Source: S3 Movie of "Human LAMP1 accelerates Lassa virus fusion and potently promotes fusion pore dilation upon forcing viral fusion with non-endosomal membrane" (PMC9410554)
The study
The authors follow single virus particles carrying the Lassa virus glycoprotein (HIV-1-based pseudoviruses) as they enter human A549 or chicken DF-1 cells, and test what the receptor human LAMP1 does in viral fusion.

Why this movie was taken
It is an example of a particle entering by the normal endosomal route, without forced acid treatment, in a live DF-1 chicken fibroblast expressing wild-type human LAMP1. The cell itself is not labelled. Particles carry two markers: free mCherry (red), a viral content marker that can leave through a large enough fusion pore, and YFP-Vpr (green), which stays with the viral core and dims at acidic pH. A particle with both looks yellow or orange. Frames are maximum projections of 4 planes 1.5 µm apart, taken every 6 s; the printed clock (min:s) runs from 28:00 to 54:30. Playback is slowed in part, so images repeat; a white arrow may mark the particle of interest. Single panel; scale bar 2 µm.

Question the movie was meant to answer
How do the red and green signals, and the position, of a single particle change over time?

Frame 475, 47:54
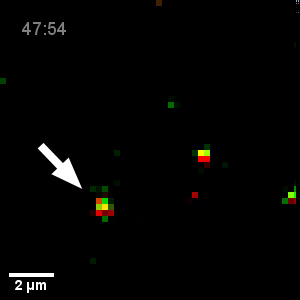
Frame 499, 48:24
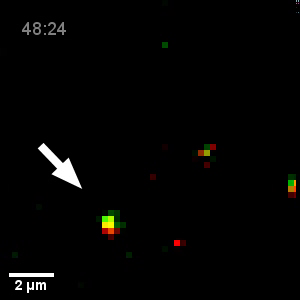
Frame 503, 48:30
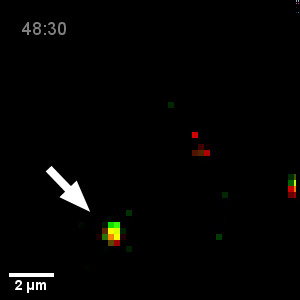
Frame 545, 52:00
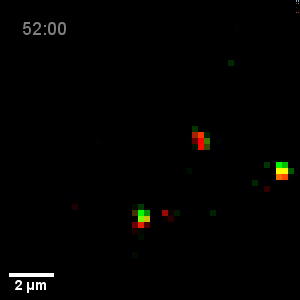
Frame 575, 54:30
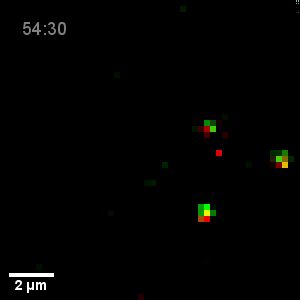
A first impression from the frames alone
A probable fusion pore passes protons within 6 s but retains mCherry for seven minutes. Seen: YFP-Vpr is absent up to 47:24, is back at full strength at 47:30, and stays visible to 54:30 while overlapping mCherry; mCherry dips recover. Known: YFP-Vpr is dimmed by acid, and free mCherry should leave through a wide pore. Inference: the virus opened a small pore to the neutral cytosol that never widened, so pore opening and pore enlargement are separate steps, and an entry can stall between them even when human LAMP1 is present. Lasting loss of acidity by the endosome, or damage to it, would look the same.

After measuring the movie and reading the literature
Stalled Lassa pseudovirus fusion, already reported in paper
One virus particle regains its acid-dimmed green core signal within one 6-second frame yet still shows some red contents in all 71 later frames; the authors chose this movie to show exactly that event and conditionally call it stalled fusion.

What cannot be tested here comes first: the movie has no endosome pH or damage marker and no way to tell whether this particle's mCherry was cut free. The mechanism therefore stays inferred, and the event is one particle in one movie.

The observation is right. After removing repeated playback frames there are 266 acquisitions. YFP-Vpr is dark in 45 of 45 acquisitions from 43.0 to 47.4 min, then jumps from 3 to 791 units between 47:24 and 47:30, against 891 before quenching. In all 71 later acquisitions both colours exceed background. Neither of two neighbouring spots brightens likewise. No other green spot lay within about 4 um beforehand, and mCherry did not double, so a second virus is very unlikely. The particle earlier crosses another red-only particle; brightness favours the authors' tracking, with one crossing frame against it.

Retention is less complete than the title implies. mCherry falls 58% between 47.5-48.5 and 52.5-54.5 min while YFP falls 30%, and two neighbours do not fade. Slow leakage, local focus and display clipping cannot be separated. mCherry also rises about 40% when YFP returns, unexplained.

In the five other movies, mCherry leaves with YFP recovery in two (S1, S4), later in two (S2, S5) and not at all in one (S6). The delayed cases show that a neutral interior can precede protein release. A small pore that has not fully widened is the best single reading, about 45%. Against it, 15-20% of particles keep mCherry after detergent, and some no-release events survive the fusion inhibitor ST-193 while release events vanish (one experiment). 'Never widened' also exceeds the seven minutes recorded, since plotted lags run to 10-15 min for endosomal entry with LAMP1 and about 30 min for forced fusion without it.

None of this is new. Fig 4D plots this same particle; the text gives the pore explanation and the immature-particle and recycling alternatives, and calls the event 'stalled fusion', conditionally. Fig 5 counts such events with and without human LAMP1; Figs 6, 7 and 8 and S7 show the class elsewhere, and S8 gives the quenching rates. Long-lived small pores were described for an avian retrovirus envelope in 2011. The finding is in the source paper and its interpretation only partly supported.

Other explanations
1) Immature particle, mCherry tethered to YFP-Vpr, pore of any width: about 25%. For: 15-20% saponin-resistant fraction; co-movement. Against: R/G falls 0.90 to 0.47, not expected of a fixed 1:1 tether unless bleaching or clipping acts; authors' argument that fractions differ between conditions.
2) Endosome neutralisation, damage or recycling to the surface around an already proton-leaky virus: about 25%. For: no lumenal marker in 1 of 1 movie; no-release bars survive ST-193. Against: 1 movie (S6) with external pH 5 shows the same phenotype, though the authors say such particles may sit in endosomes; abrupt step. Not excluded here.
3) Second two-marker virus arriving at 47:30: under 3%. In 9 of 9 acquisitions from 46.6 to 47.4 min no other green spot above threshold lay within 95 px, about 4 um; an equal virus would give mCherry about 1,400, observed 775. The mCherry rise of about 40% points the other way but is too small for an equal virus.
4) Focus, exposure or display artefact for the YFP step: under 2% (0 of 2 bystanders brighten likewise).
5) Identity swap with a second red-only particle at 43:36-43:54: about 5%. After the crossing the arrowed particle is brighter in red (median 473 vs 135, p=0.0003), as before it (614 vs 197, p=0.002). Against: at 43:48 the arrowed spot is the dimmer one (230 vs 620). A swap would not alter the recovery itself.

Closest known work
PMC9410554 (source, opened): same particle, event, reading and main caveats. Left as new: only small photometric notes (mCherry rise at recovery; faster mCherry fade), n = 1 and unexplained.
PMC3024281 (opened, passages): ASLV Env pseudoviruses in endosomes; small pores stable for minutes, some reclosing. Same concept; different envelope, receptor and marker.
PMC10406333 (opened, passages): arenavirus pseudoviruses, same markers, YFP quenching and dequenching, slightly delayed release; no stalled class in the passages read.
PMC3739801 (not opened; title and opening): HIV-1 content release and intraviral pH rise.

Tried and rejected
Second virus (no nearby green spot in 9 of 9 acquisitions, mCherry does not double). Global brightness or focus step (0 of 2 bystanders). YFP bleed-through as the red signal (in 4 of 4 release movies bright YFP coexists with near-background red). Total mCherry loss at the end (54:12 dip recovers). Bleaching as the cause of YFP loss (YFP returns). Track swap (unlikely on brightness, one of five crossing frames against). Not rejected: partial mCherry leak, immature particle, endosome neutralisation.

